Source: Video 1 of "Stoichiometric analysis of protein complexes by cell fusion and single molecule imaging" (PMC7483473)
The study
The authors co-plate cells expressing a fluorescently labelled protein with unlabelled cells that carry an inducible viral fusogen (VSVG), fuse them into large syncytia with a brief drop to pH 5.5, and use the syncytia for single-molecule measurements of protein complexes.

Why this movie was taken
It looks at a membrane protein in a live syncytium after fusion. The protein is the beta-2 adrenergic receptor (ADRβ2), a G protein coupled receptor, tagged with the fluorescent protein mNeonGreen and expressed in U2OS human osteosarcoma cells. There is a single greyscale panel; bright signal is mNeonGreen-ADRβ2. According to the methods, live single-molecule imaging was done by TIRF (which excites only a thin layer next to the coverslip) with 488 nm excitation at 37 °C, about 1–2 h after fusion; the video's own legend does not repeat these settings. The printed clock runs from 0 to 25.35 s over 170 frames, about 0.15 s apart. No scale bar is given.

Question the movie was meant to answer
How does labelled ADRβ2 behave over time in the plasma membrane of fused cells, and how does this compare with membrane proteins in unfused cells?

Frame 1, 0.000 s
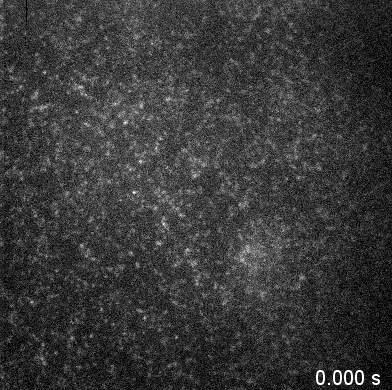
The basal plasma membrane of a U2OS syncytium carries ADRβ2, a seven-helix receptor that senses adrenaline and passes the signal to the G protein Gs, raising cAMP. In unfused HEK293 cells, unstimulated receptors switch between almost immobile, slow and fast lateral diffusion [PMC7266782], and they spread diffusely over the surface until agonist and β-arrestin gather them into clathrin-coated pits [PMC9681205]. Here VSVG, triggered by low pH, has merged the membranes of expressing and unlabelled cells, so mNeonGreen-ADRβ2 can spread from its donor membrane into a larger shared one. That dilution should separate receptors enough to count the subunits in each complex; the movie asks whether they still move freely after fusion.

At this moment the receptor is already dispersed across the membrane, as many faint, roughly diffraction-sized spots over a hazy background, with no visible boundary between donor and acceptor membrane. Many spots are probably single receptors or small complexes, but density is still high enough for neighbours to overlap, and brightness in one frame cannot establish stoichiometry. One broad, diffuse patch probably reflects receptor in internal membranes just above the surface, or membrane lying closer to the coverslip. The dimmer flank may hold less receptor, adhere less closely or simply be less illuminated. Mobility cannot yet be judged.

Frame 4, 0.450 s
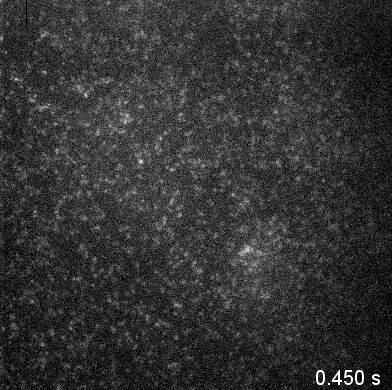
ADRβ2 is partly moving and partly held within the syncytium's membrane. After 0.45 s, roughly two in five of the brighter spots still lie within half a spot's width of where they were, against about one in twenty expected by chance; the others have shifted, blurred or gone dark, while the overall distribution hardly changes. That fits a mixture of receptors diffusing laterally and receptors that are confined, with no sign of collective flow. Mobile β2 receptors in other cells diffuse at roughly 0.05–0.16 µm²/s [PMC7266782], enough to cross most of a diffraction-limited spot between frames, so at this density the moving ones are easily lost. Still receptors are easier to detect than moving ones, so this share overstates the held fraction.

Among the held receptors, one bright central spot and several clusters near the dimmer margin keep their positions throughout, probably through cortical actin, a coated pit or a docked endosome; no marker distinguishes these. The broad patch also remains, with a compact bright core. The whole membrane is already about a tenth dimmer, most simply from photobleaching under continuous illumination. Fusion has evidently not frozen the receptor in place.

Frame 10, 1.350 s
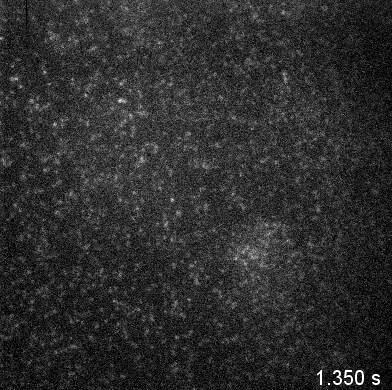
ADRβ2 seems to alternate between diffusing and pausing in the syncytium's membrane. Many faint spots keep reshuffling from frame to frame, but a large share hold still long enough to follow. The bright central spot stays in place until about 1.05 s, looks smeared at 1.20 s and is much dimmer by 1.35 s. Its receptors may have escaped a temporary trap and spread out, though bleaching or overlapping neighbours could give the same sequence. Nearby, another compact spot becomes distinct at about 1.05 s and keeps its position through 1.35 s, as expected if a receptor had just been captured. In other cells, GPCRs are paused by the actin cortex and, once activated, by clathrin-coated pits; nothing here identifies which.

The broad patch's bright core weakens from about 0.75 s to roughly half its brightness while the diffuse patch remains. The core was therefore probably a small group of receptors or a vesicle within a longer-lived compartment or close membrane contact. Across the membrane the signal has dropped by about a fifth since the start, as bleaching removes moving and held receptors alike.

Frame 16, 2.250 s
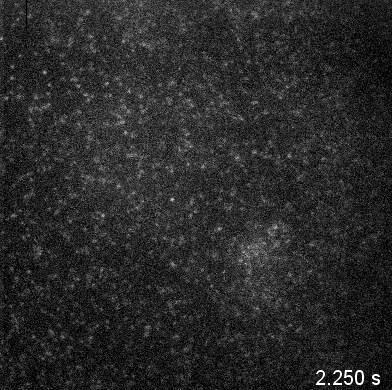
ADRβ2 continues to show two behaviours in the syncytium's membrane, and the held one is common: about a third of the brighter spots are still found in the same place a second later, far above chance. The compact spot near the centre, probably the one that became distinct at about 1.05 s, stays within roughly its own width throughout these 0.9 s. A fast-diffusing β2 receptor, at about 0.1 µm²/s, would typically travel about 0.6 µm in that time, so this one is probably tethered by the cortex or in a membrane domain, though receptor stuck to the glass would look the same. By contrast, the brightest spot at 1.35 s shines for little more than one frame: it falls to a third by 1.50 s and is lost by 1.65 s, as when mobile receptors briefly overlap.

The cluster near the dimmer margin keeps its place while its bright points rearrange, now as an arc, now as separate spots. This suggests several receptors moving within a longer-lived domain or membrane fold. The broad patch behaves similarly: it persists as its bright grains shift. Bleaching has by now removed nearly a third of the total signal. No net flow is visible.

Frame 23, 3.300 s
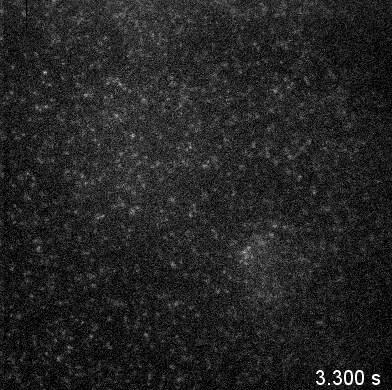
Many ADRβ2 sites stay occupied in the syncytium's membrane while other receptors keep diffusing. One compact spot toward the dimmer left margin has held its place with steady brightness since the recording began and is still distinct. A short row of spots just below it also keeps its position, even as its individual points brighten and fade. These receptors are probably held by the cortex or a membrane domain, though the single spot could equally be receptor stuck to the glass.

The tethered receptor near the centre is bright until 2.40 s, falls to about half by 2.70 s without moving away, and stays at that half level to 3.30 s. A lasting drop to one half fits two fluorophores held together, one of which bleached; one of two receptors leaving the same trap would look alike.

In the broad patch, bright grains regroup along one edge, and from about 3.15 s a compact spot reoccupies the very place that held the core at the start. That suggests a lasting site that receptors or receptor-carrying vesicles reuse. The fading of the whole field continues, consistent with bleaching.

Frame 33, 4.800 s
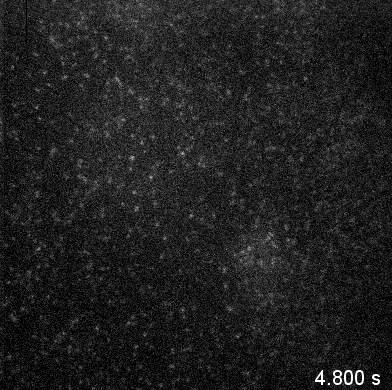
Bleaching is now removing ADRβ2 step by step from sites that stay put. The compact spot toward the dimmer left margin, steady since 0 s, drops to about half its brightness at 4.80 s without shifting. A fast-diffusing receptor would typically travel over 1 µm in that time, so this is a small immobile group that lost a fluorophore, or part of which blinked, rather than diffused away. The tethered spot near the centre, already at half brightness, goes dark by 3.90 s, as expected when a second and last fluorophore bleaches, though release cannot be excluded. The row near the margin shrinks to one or two points.

Nearer the centre, a short line of receptors fades by 3.75 s, reappears in nearly the same place by 4.05 s, breaks into spots, and is still traceable at 4.80 s. Probably receptors repeatedly visit one membrane domain or fold, perhaps along a cortical fibre, though membrane moving in and out of the thin illuminated layer would also make it flicker. At the broad patch's edge, the reoccupied spot stays in place throughout while other grains reshuffle. Total signal is now little over half of what it was at the start, and spots are visibly sparser.

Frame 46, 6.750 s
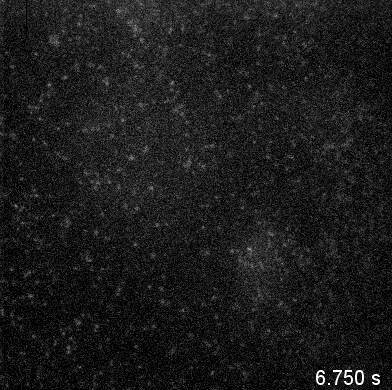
ADRβ2 is still trapped at some sites only briefly and at many others for seconds, while the rest keeps reshuffling. The compact spot toward the dimmer left margin, which halved at 4.80 s, goes dark by 5.85 s. Its two roughly equal downward steps at one place suggest two fluorophores held together: a receptor pair, or two receptors in one trap. Another small spot near that margin keeps its position throughout these 1.95 s, so it is firmly held or stuck to the glass. A site between the margin and the centre dims around 5.4–5.7 s but is bright again at essentially the same place from 6.15 s. Recapture at a lasting trap would explain this, as would blinking of one fixed receptor.

The short line of receptors, probably the one traceable at 4.80 s, is most continuous at 5.10 s, then breaks into separate spots and is largely gone by 6.45 s. To its right, another short chain is clear by 6.15 s and loosens by 6.75 s. Receptors probably line up along cortical fibres or membrane folds, though chance alignments are possible at this density. The broad patch and the spot at its edge persist. About half of the spots first visible have now been lost, mostly to bleaching.

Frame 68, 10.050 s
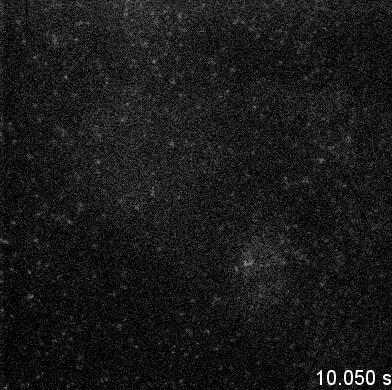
Bleaching has done most of its work, and the ADRβ2 spots that remain are increasingly those that do not move. Signal was lost fastest in the first few seconds; here the decline flattens, leaving far fewer spots, most clearly toward the dimmer left margin. Nearly half of the spots resolvable in a frame now lie at places occupied throughout these 3.3 s, when a fast-diffusing receptor would typically travel just over 1 µm. Still spots are easier to detect, so the true share is probably smaller. One site near the margin has been occupied for at least six seconds and another for about nine, long for a passing corral and better suited to a cytoskeletal anchor, a coated pit or receptor stuck to the glass.

Between these sites, receptors briefly trace an arc around 7.8–8.4 s that is gone by 10.05 s, again suggesting a membrane fold or cortical boundary, or chance. At the broad patch's edge, the long-held spot fades at about 9.1 s after some six seconds in place, and a new one appears from 9.6 s several spot widths away, probably a fresh capture or another vesicle. As spots thin, a second, larger and fainter haze shows up beside the patch, probably receptor in internal membranes that bleaches less, or autofluorescence.

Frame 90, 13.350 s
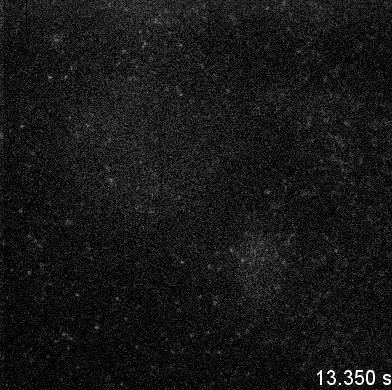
Receptors at the lasting sites are being lost one by one, while new ones are still being captured. One anchored ADRβ2 spot near the dimmer left margin is bright through 11.10 s, about half as bright by 11.70 s and gone by 12.75 s without visibly moving. That stepped loss suits bleaching of two held fluorophores better than diffusion away, though internalization or detachment would look similar.

Higher along that margin, another spot occupies the same place at both ends of the interval. At 11.55 s a second appears abruptly beside it, and the pair is still there at 13.35 s. A mobile receptor has probably been trapped nearby, so the membrane still offers sites that hold receptors for over a second.

At the left edge of the broad patch, the spot of 9.6 s lasts to about 11.7 s, a second place several spot widths away is occupied from about 11.4 to 12.7 s and is brightest around 12.15–12.30 s, and a third close to that appears by 12.9 s. Receptors or vesicles are therefore arriving at several neighbouring places along this edge, each for a second or two, within a longer-lived structure. Overall the spots keep thinning slowly, as expected from bleaching, with no collective flow.

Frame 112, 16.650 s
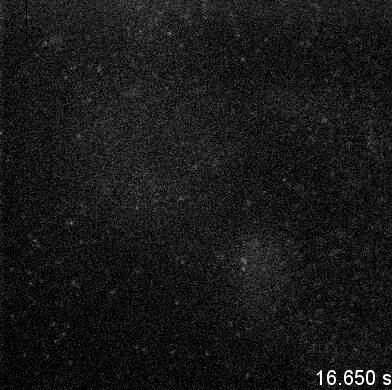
ADRβ2 is held for seconds at one place on the patch's left edge even as bleaching thins the signal elsewhere. A compact spot there, close to but distinct from the one seen at 12.30 s, keeps its position and nearly constant brightness throughout these 3.3 s. At 14.70 s it flashes to more than twice that level and is back to it within 0.3 s. A second receptor passing through the same spot, or a vesicle touching the membrane briefly, would fit; the site does not go on accumulating receptor. From 16.35 s another spot appears about two and a half spot widths away while the first stays where it was, so this is a newcomer beside it, not one group splitting and not evidence of vesicle fission.

Near the dimmer left margin, a short slanting row of receptors stays in place, and a new member joins abruptly at 14.70 s and remains, probably another capture by a lasting cortical or membrane feature. Of the pair higher up, the later arrival is gone by 14.55 s after about three seconds, and the other dims from about 13.8 s, through bleaching or release. Elsewhere, receptors keep reshuffling without collective flow.

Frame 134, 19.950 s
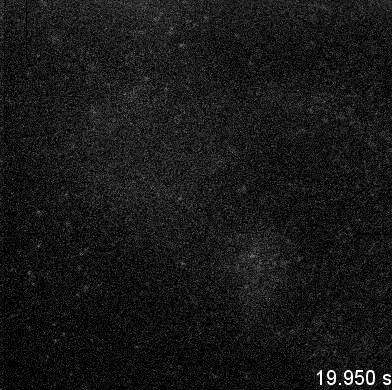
ADRβ2 is released or bleached at the patch's left edge and is then held at a different place inside the patch. Both members of the pair flicker but stay in place until about 17.55 s, then fade together by about 18.0 s without separating, so bleaching, release or retreat from the illuminated layer all fit. At 18.60 s a compact spot appears abruptly further inside the patch and stays within its own width to 19.95 s. A receptor was probably captured there, or a receptor-carrying vesicle settled near the coverslip; the place lies clearly inward of the old one, so this is not simple reuse.

Near the dimmer left margin, members of the slanting row still occupy the same places after 3.3 s, and one has now been there for well over ten seconds. Above the row, a spot that had stayed at steady brightness for several seconds goes dark in a single frame at 17.85 s. That all-or-none loss is what one bleaching fluorophore gives, so the spot was probably a single labelled receptor, firmly held or stuck to the glass, rather than chance visits. Elsewhere, spots keep reshuffling and thinning, now only slowly.

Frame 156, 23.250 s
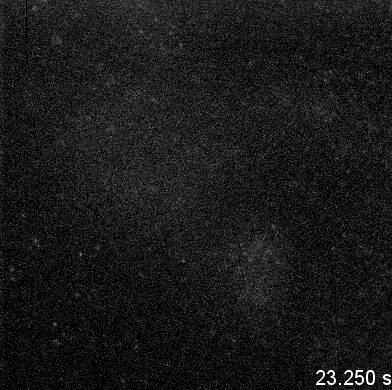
ADRβ2 keeps being exchanged at the broad patch while long-held sites elsewhere disappear one at a time. The spot captured inside the patch is gone by about 20.4 s, after some 1.7 s in place. Between 20.4 and 21.3 s bright spots appear near the patch's left edge and upper part at positions that differ between frames, as for mobile receptors or small vesicles passing through. At the patch's lower edge, by contrast, one spot stays in place from about 20.25 to 22.95 s and then vanishes, so receptor is still held there too. The diffuse patch itself persists, so its signal does not depend on these spots.

Near the dimmer left margin, an anchored spot that had been in place for about twenty seconds goes dark by 22.5 s, again without moving, while others there and toward the top edge keep their positions, so they are probably held by the cortex or stuck to the glass. Capture continues as well: above and left of the patch, a spot appears abruptly at 22.35 s and stays. About half of the resolvable spots now sit at places occupied throughout the interval. No collective flow is visible.

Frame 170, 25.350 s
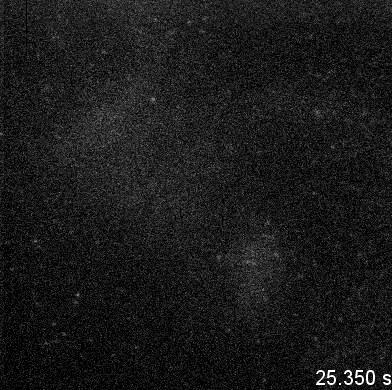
Even at the end of the recording, ADRβ2 is both moving and held in the syncytium's membrane. Above and left of the broad patch, the spot captured at 22.35 s keeps its place, weakens at 24.45–24.75 s, then is brighter than before at 25.05 and 25.35 s. A fixed receptor blinking, or receptors revisiting one trap, would explain this; permanent bleaching of a single fluorophore would not.

In the patch, a compact spot appears at 24.60 s, then weakens and wanders slightly, so brief capture or a vesicle near the coverslip is possible. Several spots near the dimmer left margin keep their places, some for over twenty seconds, while the one left of the patch is gone by 24.0 s. From about 24.3 s, diffuse signal in the upper part of the larger haze brightens by roughly a fifth, while most of the field changes far less. New light there cannot come from bleaching; an internal membrane or a fold of surface probably moved toward the coverslip.

Fusion thus leaves a receptor population with both mobile members and a substantial held share of the visible spots. Membrane proteins in unfused cells show both states too, but this movie has no unfused control to compare directly.

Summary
ADRβ2 senses adrenaline and activates Gs, so how it moves in the membrane affects which partners it meets. VSVG fusion joins labelled and unlabelled cells, letting mNeonGreen-ADRβ2 spread through shared membrane. At 0 s the receptor is already dispersed in crowded, faint spots. By 0.45 s more than half of the brighter spots have moved or gone dark without collective flow, as expected for lateral diffusion plus bleaching, but about two in five are still in place, far above chance. Held sites are common: dozens last at least five seconds, and a few over twenty, probably at cortical anchors or membrane domains, or stuck to the glass. Several lose their light in one or two steps without moving, as single bleaching fluorophores would, while new spots are captured to the end. Signal falls from the first frame, with a time constant of about 4 s, most likely by photobleaching; spots halve by about 6 s and the loss levels off after about 10 s. A broad, diffuse patch persists throughout, with spots held briefly in turn along its edge, and a larger haze beside it brightens locally from about 24.3 s.

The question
The movie answers the first half partly. After fusion, ADRβ2 is a mixture of laterally mobile and held receptors, shown by the reshuffling between 0 and 0.45 s and by sites occupied throughout intervals of two to three seconds. Such sites make up roughly half of the resolvable spots, but still receptors are easier to see than moving ones and one trap may be refilled, so this is not an immobile fraction. Early crowding, frame spacing, bleaching and the lack of a scale bar prevent a diffusion coefficient or stoichiometry. My displacement estimates used published values. The comparison with unfused cells is not answered here, because no control is shown. In unfused HEK293 cells, tracking of the same receptor found about 17% almost immobile, 57% slow and 26% fast [PMC7266782], so coexistence of the two behaviours is ordinary. The movie argues against wholesale immobilisation by fusion, but cannot exclude a moderate rise in holding.

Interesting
First, some receptor sites stay occupied for over twenty seconds at nearly constant brightness, and several end in one step. They could be single anchored receptors or receptor stuck to glass. Coated pits are possible: β2 receptors normally gather there only with agonist [PMC9681205], yet VSVG-fused SUM-159 cells carry 75% more AP-2 spots 20 min after fusion [PMC8302681]. Confidence in long-lived sites is high; in their identity, low. Co-image AP-2 and actin, disrupt each, add an antagonist, and test tagged receptor fragments on bare glass.

Second, the diffuse patch bleaches far less than the spots: its excess over its surroundings falls by only about a third, early on, then stays constant. It may be receptor in an internal compartment above the surface, where illumination is weaker, or autofluorescence. Persistence is clear; the explanation is uncertain, as is that of the late brightening in the larger haze. Vary TIRF depth, co-label endosomes and Golgi, and image unlabelled syncytia.

Third, receptor is held at one place on the patch's edge at the start and again from about 3.15 to 9.1 s, then at several neighbouring places in turn (9.6–11.7, 11.4–12.7 and 12.9–17.5 s). This could be a membrane region rich in traps, or vesicles approaching the surface. The sequence is moderately sure, the mechanism low. A pH-sensitive extracellular tag would help separate surface from endosomal receptor, and dynamin inhibition would test endocytosis.

